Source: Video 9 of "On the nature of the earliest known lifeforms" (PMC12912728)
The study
The authors removed the cell wall from a Gram-positive bacterium, Exiguobacterium strain-Molly, isolated from freshwater springs within the Dead Sea. They grow the resulting protoplasts (EM-P) in half-strength tryptic soy broth with 7% (w/v) Dead Sea Salt at 30 °C, follow their life cycle, and compare their shapes with Archaean microfossils.

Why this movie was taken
It is one of a group of movies following EM-P cells that carry hollow intracellular vesicles (also called vacuoles). In such cells the cytoplasm lies in the spaces between vesicles. It is a single greyscale panel of live cells with no fluorescent marker. It looks like phase contrast, which the paper uses for similar images, but the caption does not name the method. No clock is printed and the frame interval is not stated. The caption gives the white scale bar as 5 mm, presumably meaning 5 µm. The file has 259 frames, of which only about 70 are distinct, so many are repeats.

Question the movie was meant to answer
What state are the cells, their vesicles and the surrounding material in, and does any of it move or change during the recording?

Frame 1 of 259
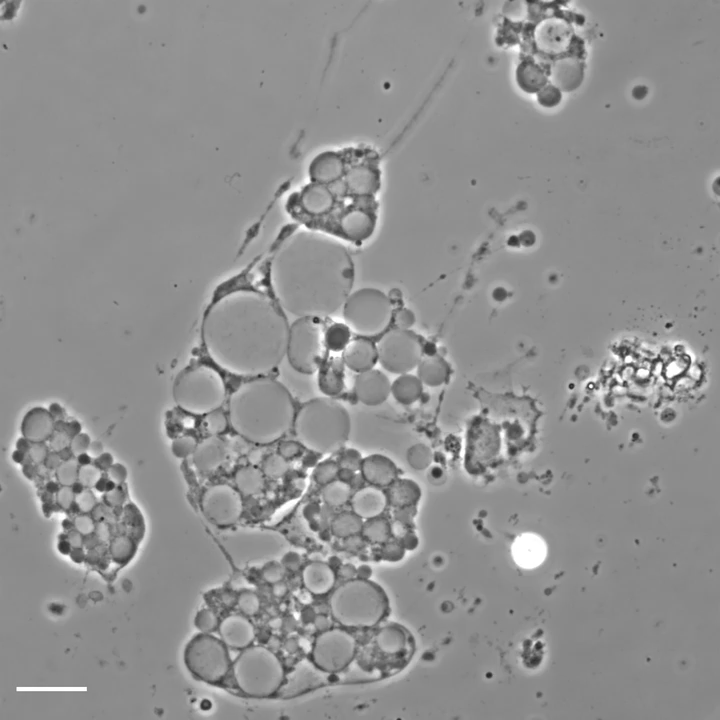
These are Exiguobacterium protoplasts, bacteria stripped of their wall, so the membrane alone sets their shape. With no peptidoglycan to enforce a rod or coordinate division, lipid supply, membrane tension and osmotic balance with the salty medium largely govern form. In wall-less bacteria generally, membrane made in excess of cell volume can fold into internal vesicles; that probably happened here, though this frame cannot show it. The recording asks whether such vesiculated cells are still dynamic.

At the start, hollow vesicles fill most of each cell. The largest are about 6 µm across if the bar is 5 µm, and their lumens match the medium in phase density, which suggests dilute contents rather than cytoplasm. The denser, granular cytoplasm is squeezed into thin seams and wedge-shaped junctions between them. The vesicles are mostly round, suggesting membranes under tension, and flatten only where crowded. Some cells are packed with small vesicles, while the central cluster has large ones with little cytoplasm around them, perhaps a later stage. Thin, beaded strands extend from several cells, probably drawn-out membrane or cytoplasm. Ragged, collapsed remnants and scattered granules nearby suggest that some cells have already lysed. One still frame cannot establish movement or viability.

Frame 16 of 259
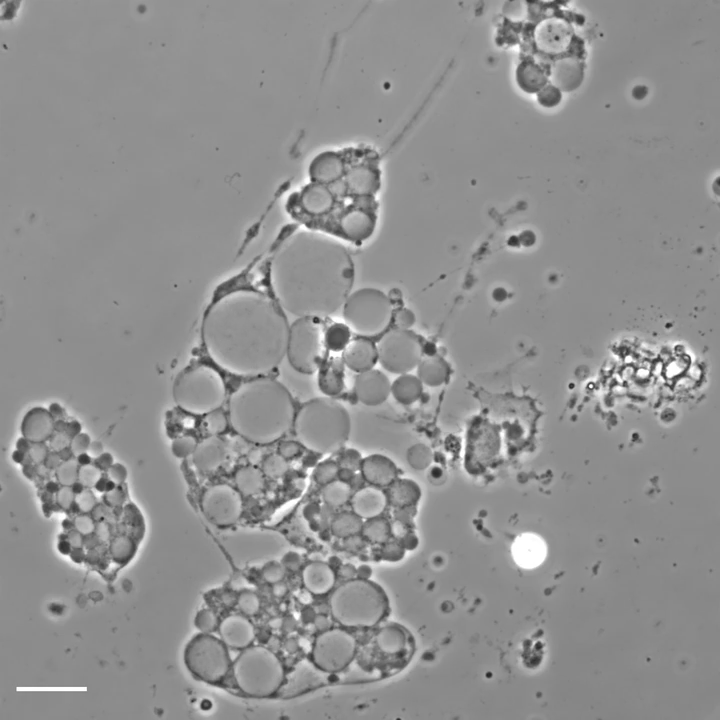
The vesiculated protoplasts hold their arrangement over this stretch, but something inside one vesicle has moved. In the uppermost cell's large round vesicle, an elongated dark spot resolves into two granules about 0.3 µm apart, as one slides away from the other, while the largest granule shifts by only about 0.1 µm. The vesicle's boundary stays put, so the lumen is probably fluid and the granules are wandering thermally. In earlier work on such protoplasts, tiny daughter cells budded into hollow vesicles and moved about inside them [PMC10963365], so these granules may be daughter cells or mere fragments of cytoplasm.

Elsewhere, no vesicle visibly swells, shrinks, fuses or bursts, and the strands and lysed remnants stay where they were. Over this untimed interval the membranes appear mechanically stable, with no osmotic change large enough to alter vesicle size. Even the large vesicles pressed together in the central cluster remain separate, so contact alone is not causing quick fusion. The stillness does not show whether the cells are alive, since growth could be too slow to see.

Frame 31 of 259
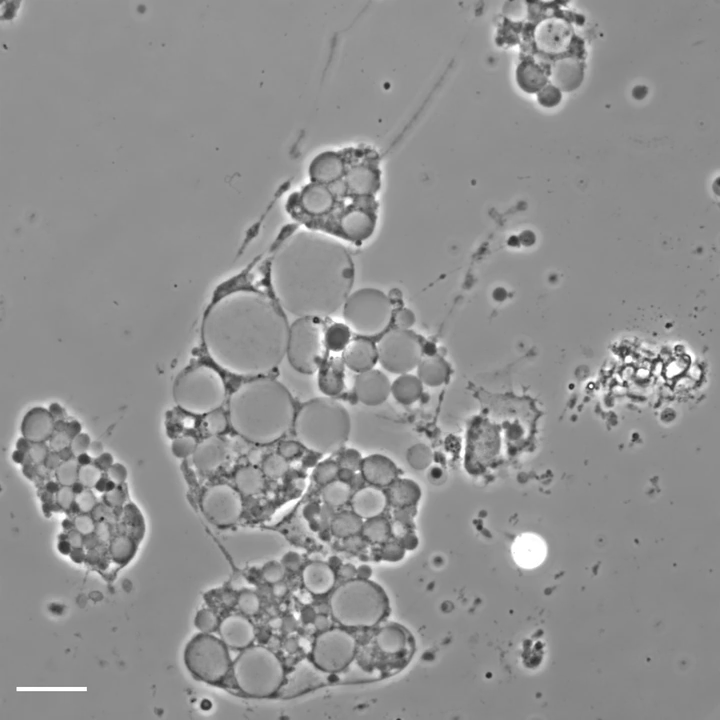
The vesiculated protoplasts keep the same outlines and contacts, and the strands stay attached and straight. In the uppermost cell's vesicle the main granules move by less than 0.1 µm, so this stretch adds little there. The busier place is the dense body within the collapsed remnant beside the central cluster: its outline holds while fine grains inside keep rearranging. It is therefore probably a fluid-filled compartment rather than solid debris. Because it lies in what seems to be a lysed cell, such jostling need not mean life.

The vesicles also keep their differences in phase density. Large ones in the central cluster look much like the medium, while several smaller spheres at cell margins, and one compact sphere wedged among the large vesicles, look denser. The denser ones probably hold more protein or cytoplasm, although phase halos and differences in height can exaggerate this. Neighbours do not visibly even out, as they would if touching compartments had opened into one another, which fits separate, sealed membranes.

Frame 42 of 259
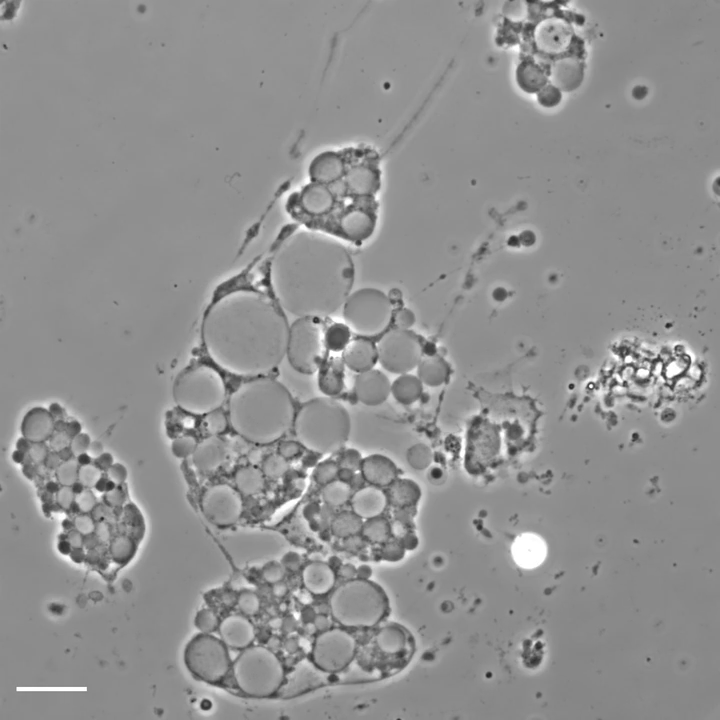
The vesiculated protoplasts keep their architecture, while one granule in the uppermost cell's large vesicle moves again. The granule that had slid away draws back by about 0.2 µm toward the partner it left, until the two nearly merge in the image. That partner and the largest granule hold their places, as do the vesicle's boundary and neighbours. A reversal of direction by one granule among unmoved ones strengthens the case for random wandering in a fluid lumen, and a shift of the whole field or of focus would not move one granule alone. Brownian motion is the simplest explanation and needs no metabolism.

Elsewhere, the packed small vesicles, the cytoplasmic seams and the large vesicles of the central cluster show no lasting change, and no vesicle fuses or empties. The crowded cytoplasm between vesicles probably restricts its granules more than a dilute lumen does, but this interval cannot test that.

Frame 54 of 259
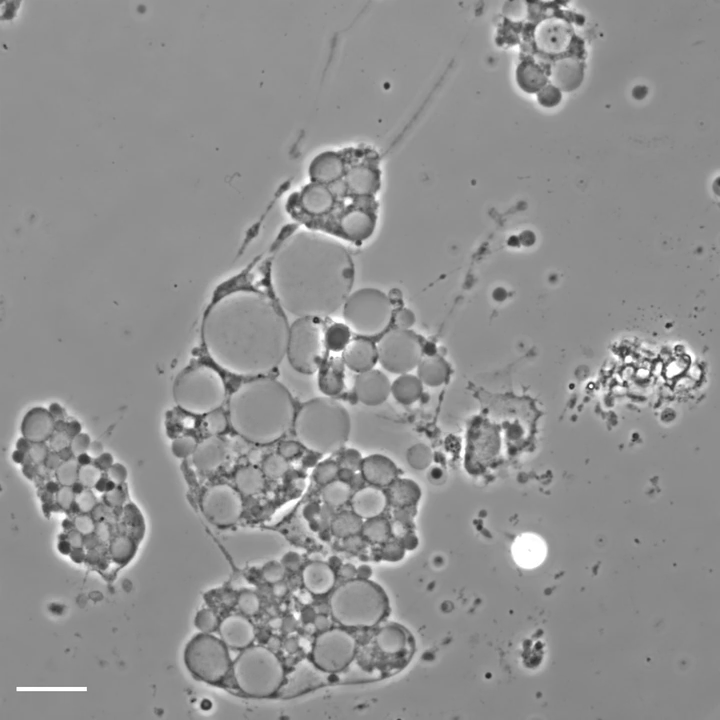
The protoplasts stay structurally static, but two granules inside the uppermost cell's large vesicle have clearly moved. The largest has shifted sideways by about 0.2 µm, and a smaller one has crossed about 0.3 µm, away from a third granule that keeps its place. The vesicle's boundary does not shift. Different granules moving by different amounts cannot come from focus or field drift, so this firmly supports a fluid lumen. The granule that stays is probably attached to the vesicle membrane.

Nearly all granules in the medium, by contrast, keep their places, and a few only rock about fixed points by less than 0.1 µm. In another recording of these protoplasts, unattached particles travel freely through the medium, so the ones here are probably stuck or tethered to the glass. The cells and lysed remnants may be stuck too, so the stillness outside says little about whether the cells are alive. The packed small vesicles and the large ones in the central cluster neither merge nor change size, so their membranes still appear sealed.

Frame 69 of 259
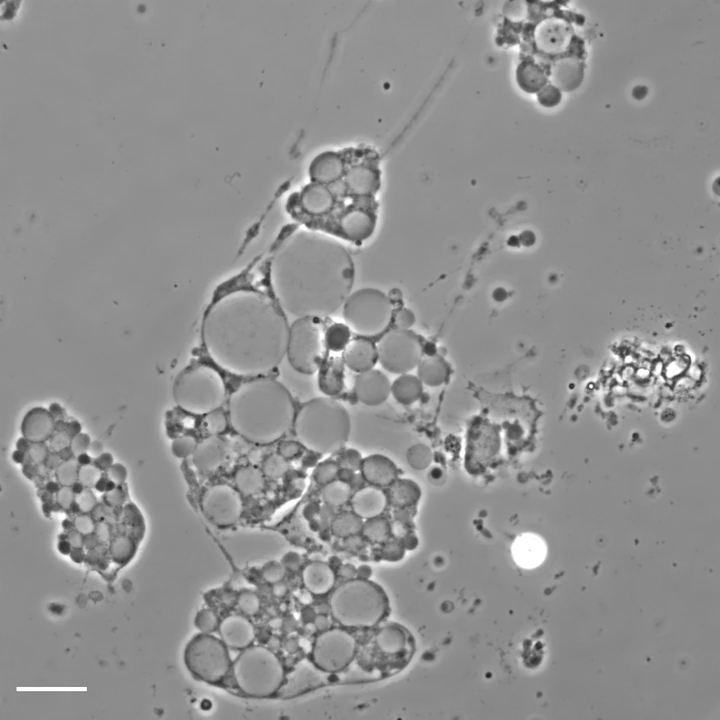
The protoplasts remain mechanically quiet, and this stretch brings little new movement. In the uppermost cell's vesicle the same three main granules are present as before, the two mobile ones having shifted by only about 0.1 µm and the third not at all; another lies near the rim. Their wandering is therefore uneven, with larger excursions between pauses, as random motion allows. Nothing suggests steady clumping or transport.

In the lowest large cell, some small clear gaps between crowded vesicles flicker back and forth in phase density, clearly more than static membranes do, without any vesicle being lastingly displaced. Tiny granules or the edges of small fluid pockets are probably jostling there, although none can be followed, so cytoplasmic flow is not established. Vesicle sizes, cell-to-cell contacts and attached strands hold, so the interval shows no fusion, rupture or net swelling. Persistent boundaries around mobile contents indicate physical compartments, not necessarily living ones.

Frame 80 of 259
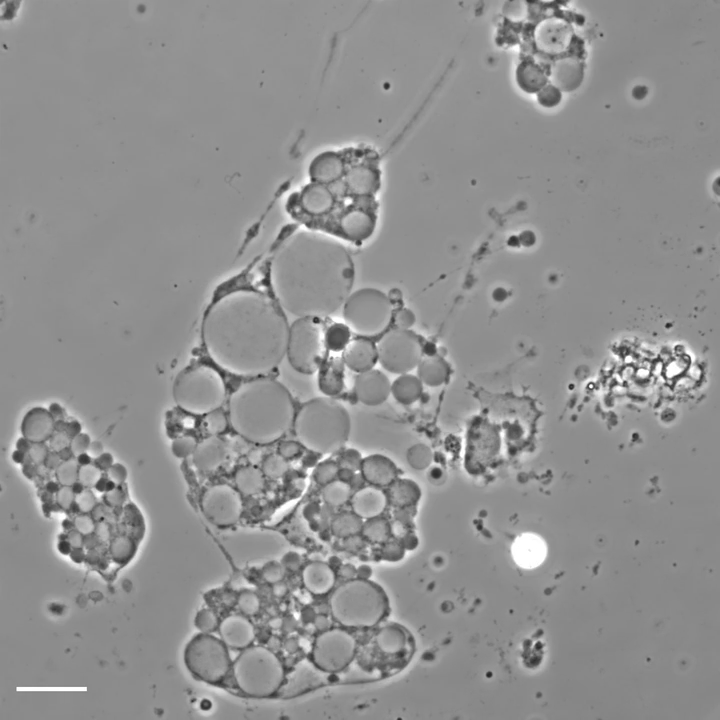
The protoplasts keep their compartments intact, while granules in the uppermost cell's large vesicle move modestly. One small granule shifts by about 0.2 µm and the largest by about 0.1 µm, and a faint one near the rim changes position. The stationary granule stays where it has been from the start. Having one fixed granule among moving ones suggests that some are held by the membrane while others are free in the lumen. Thermal motion remains sufficient to explain the moving ones.

In the lowest large cell and the packed cell above it, the vesicles keep their sizes, neighbours and phase density, and the bright cleft bordering the packed cell neither opens nor closes. The flicker between crowded vesicles produces no net displacement, so cytoplasmic streaming is not evident. Nothing here distinguishes slow living cells from intact but inactive ones.

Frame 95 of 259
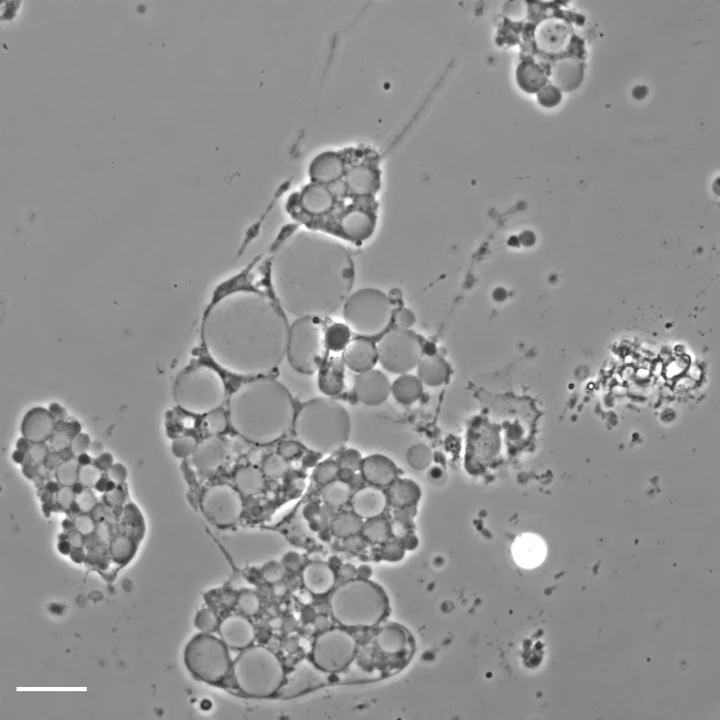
The isolated vesicle-filled cell has shed or released a nearby particle. A speck that had sat against a knob on its margin is now about 0.3 µm clear of it in the medium, while the knob and the cell's outline do not change. It may be a loosened granule or a tiny daughter cell, and nothing in the image separates these. It shows that not everything outside the cells is fixed. In the uppermost cell's vesicle, one small granule moves by about 0.2 µm while the largest barely shifts.

The lowest large cell helps show what is being held in place. A thin, smooth boundary spans the gaps between the vesicles along its lower edge, as expected of one cell membrane enclosing many compartments, and it neither bulges nor retracts. By contrast, the loose spheres on the outer side of the central cluster have no clear shared envelope, so they may be vesicles exposed when a cell membrane broke down, though no release is visible. Their persistence suggests vesicle membranes can outlast the cell around them, so intact vesicles alone are poor evidence of viability.

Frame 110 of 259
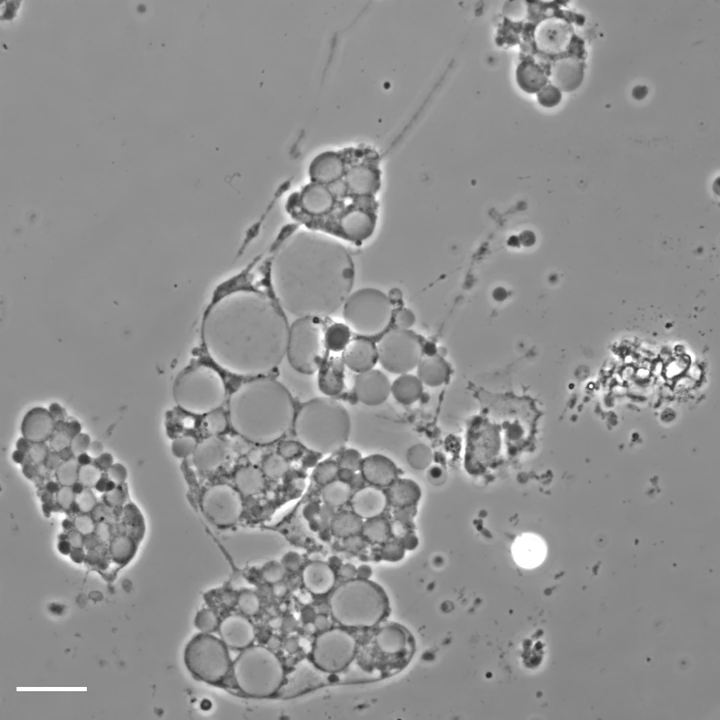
The protoplasts hold their architecture while two granules in the uppermost cell's large vesicle converge. One travels about 0.4 µm and the largest about 0.2 µm, bringing both close to the stationary granule near the middle, within an unmoved membrane. Close approach could be the start of sticking, but chance meetings are also expected of particles wandering in a small space. The particle released beside the isolated cell drifts about 0.2 µm farther along its margin. In the vesicle-rich cell beside the bright cleft, tiny granules in the cytoplasmic seams flicker, but none can be followed along a path, so neither streaming nor directed transport is evident.

One vesicle in the central cluster refines my first note that vesicles flatten only where crowded. It is D-shaped, and its flatter side faces a phase-bright gap beside the dense sphere rather than pressing directly on another large vesicle. It does not round up here, so it is probably slack, with spare membrane for its volume, or held by adhesion to its surroundings. Vesicle tension may therefore differ between neighbours.

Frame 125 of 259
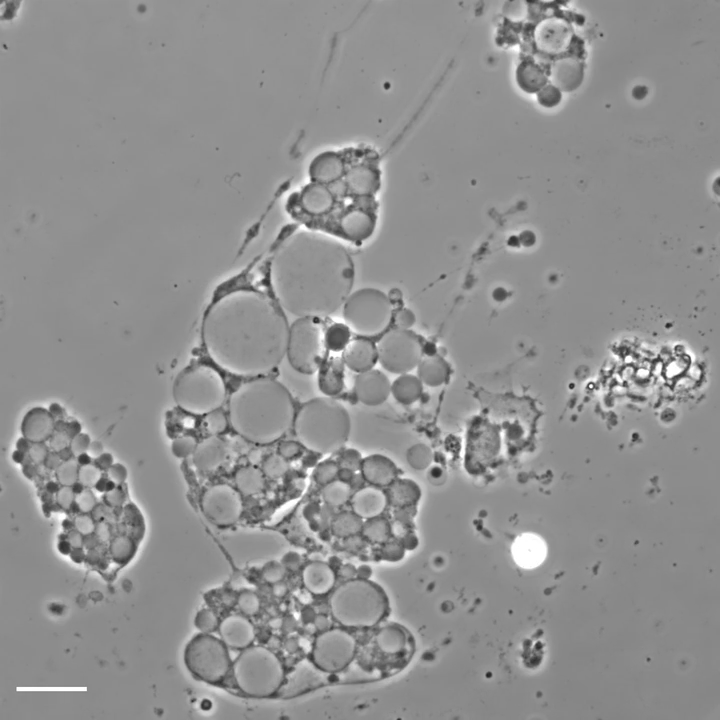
The protoplasts stay structurally unchanged, while the granules in the uppermost cell's large vesicle pass very close to one another. The two mobile granules briefly merge in the image beside the stationary one, then appear again as two spots about 0.5 µm apart, so which is which can no longer be told. That they reappear separately suggests they overlapped or met without fusing. Thermal wandering still suffices. In the vesicle-rich cells, the cytoplasmic seams and the bright cleft keep their form.

The packed cell beside the cleft contrasts with the lowest large cell. Its outer vesicles bulge separately, giving a lobed margin, whereas a smooth boundary bridges the gaps in the lowest cell. The packed cell's surface membrane probably follows its vesicles closely, with little cytoplasm between, or has been lost there, leaving vesicles held by adhesion. Phase contrast cannot resolve which. Neither margin remodels here, so both arrangements are stable on this timescale, but viability remains undecided.

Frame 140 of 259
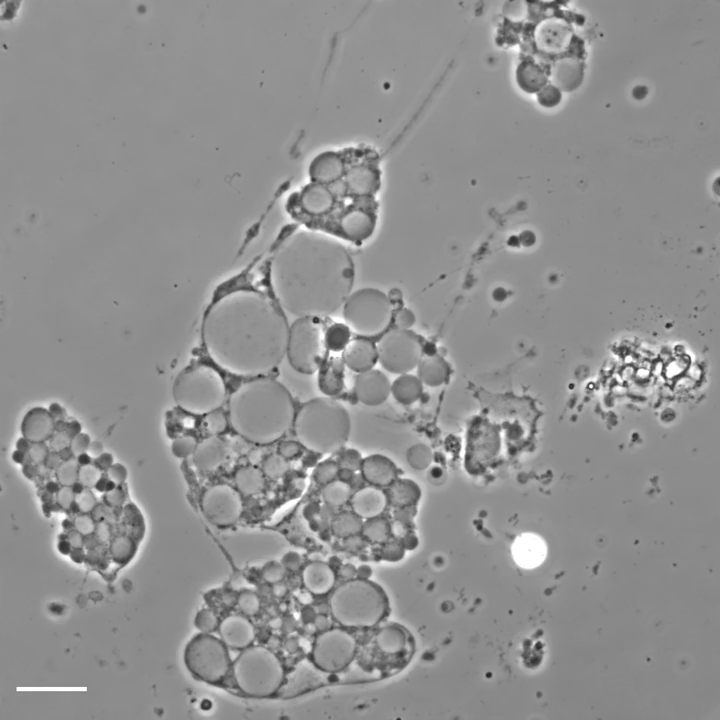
The protoplasts remain structurally still, but the close group of granules in the uppermost cell's large vesicle has opened out. Two dark granules now lie about 0.8 µm apart, compared with about 0.5 µm before, and the stationary one is distinct again at its old place. Their meeting was therefore not lasting adhesion, which fits particles wandering independently in a fluid lumen. The vesicle's membrane has not moved.

The thin strand linking the vesicle-rich cell beside the cleft to the lowest large cell keeps its straight course and both attachments. A slack, free membrane strand would be expected to undulate, so this one is probably taut or stuck to the glass. It neither shortens nor pulls the cells together, so there is no sign of active retraction. Vesicle sizes and contacts also hold, with no fusion or rupture, and viability remains undecided.

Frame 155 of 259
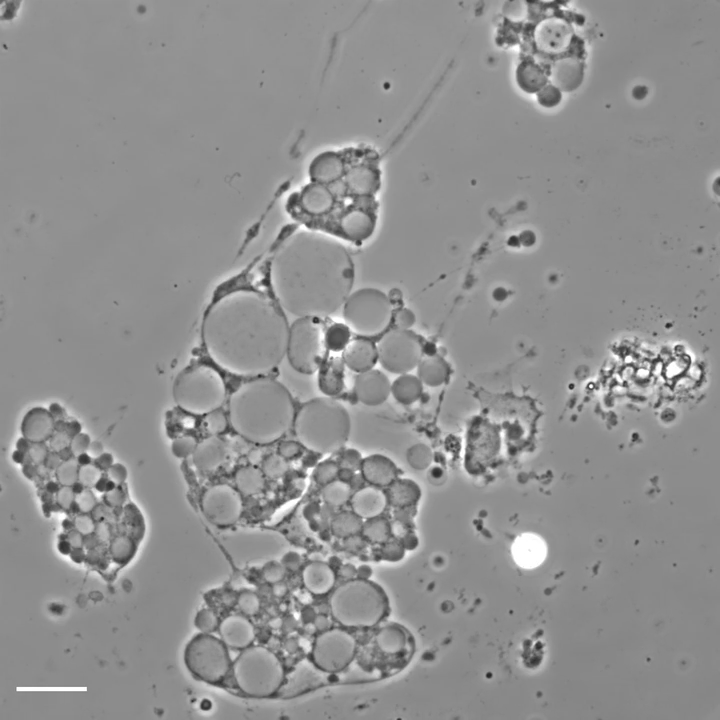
The protoplasts keep their architecture, and the mobile granules in the uppermost cell's large vesicle keep travelling. One moves about 0.4 µm toward the vesicle's lower side and the other about 0.3 µm in nearly the same direction, leaving them as far apart as before, about 0.8 µm, while the stationary granule and the membrane hold. Thermal wandering still suffices. Beside the isolated cell, the free particle moves about 0.3 µm farther along the margin, mostly in one abrupt step, perhaps pausing where it touches the glass.

A small dense body at the edge of the uppermost large vesicle in the central cluster behaves differently, staying at the same point on the rim. It is probably anchored to the membrane, perhaps as a pocket of cytoplasm budding inward, as daughter cells do in earlier images of such protoplasts [PMC10963365], although it could simply lie above or below the vesicle. It neither grows nor detaches here, so budding is not shown. Elsewhere the vesicles, seams and strands hold, with no fusion, rupture or swelling, and viability remains undecided.

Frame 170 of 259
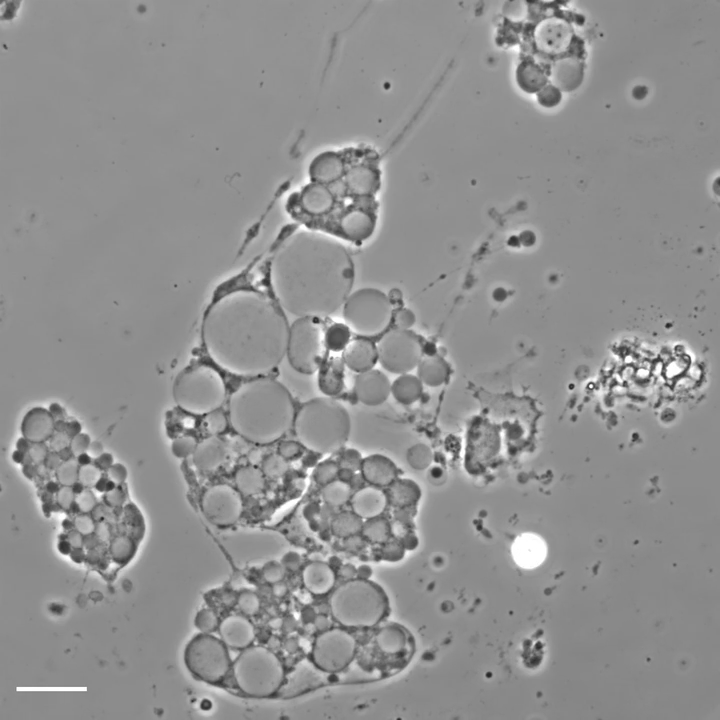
The protoplasts stay structurally still, while two granules in the uppermost cell's large vesicle move by about 0.3 µm each. A third mobile one barely shifts and the stationary one holds, so the four remain dispersed inside an unmoved membrane. Thermal wandering in a fluid lumen still accounts for this.

The collapsed remnant beside the central cluster gives a clue to why so little else moves. A thin, ragged sheet with a spiky margin extends from its dense body, probably membrane from a lysed cell that spread and stuck to the glass at many points. A free sheet would be expected to ripple or curl up, yet its edge keeps its shape here, while fine grains inside the dense body go on jostling. The remnant thus pairs a pinned membrane with a fluid interior. Neighbouring cells may be held in the same way, so neither their fixed outlines nor moving contents are good evidence about viability. No vesicle fuses, bursts or changes size.

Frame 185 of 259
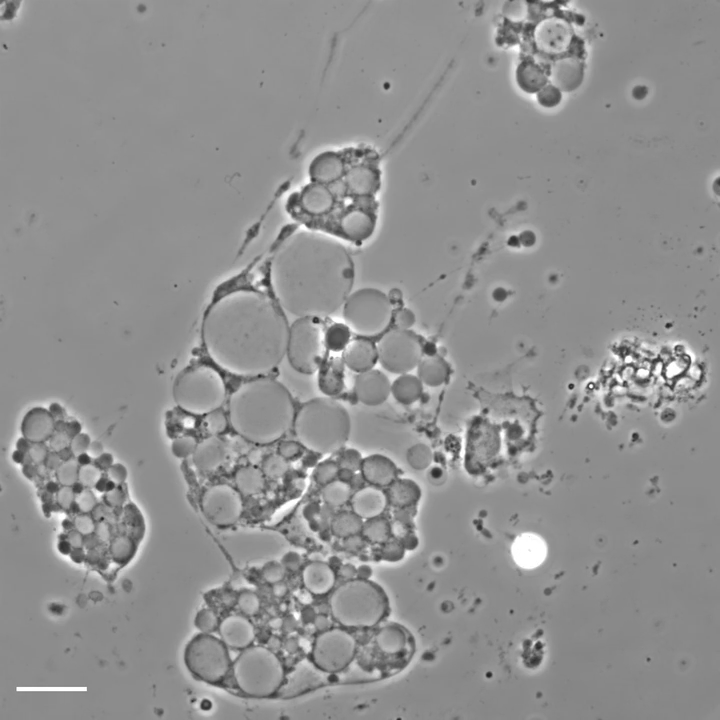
The protoplasts again show no lasting structural change. In the uppermost cell's large vesicle, the granules have shifted only slightly, from about four separate specks to a somewhat closer group, inside the same membrane. This adds little beyond the thermal wandering already inferred.

The rounded lobe at one end of the lowest large cell shows a different arrangement: a vesicle sits inside dense, granular material that fills the rest of the lobe. This is probably a pocket of cytoplasm that the crowded vesicles have not displaced, although a vesicle nested within a larger, cytoplasm-filled compartment would look similar. The lobe neither pinches off nor exchanges visible material with the rest of the cell, so it gives no evidence of budding or division. Its granules cannot be followed along any path, which fits restricted movement in crowded cytoplasm but could also reflect poor resolution of small particles. Whether the cell is alive remains undecided.

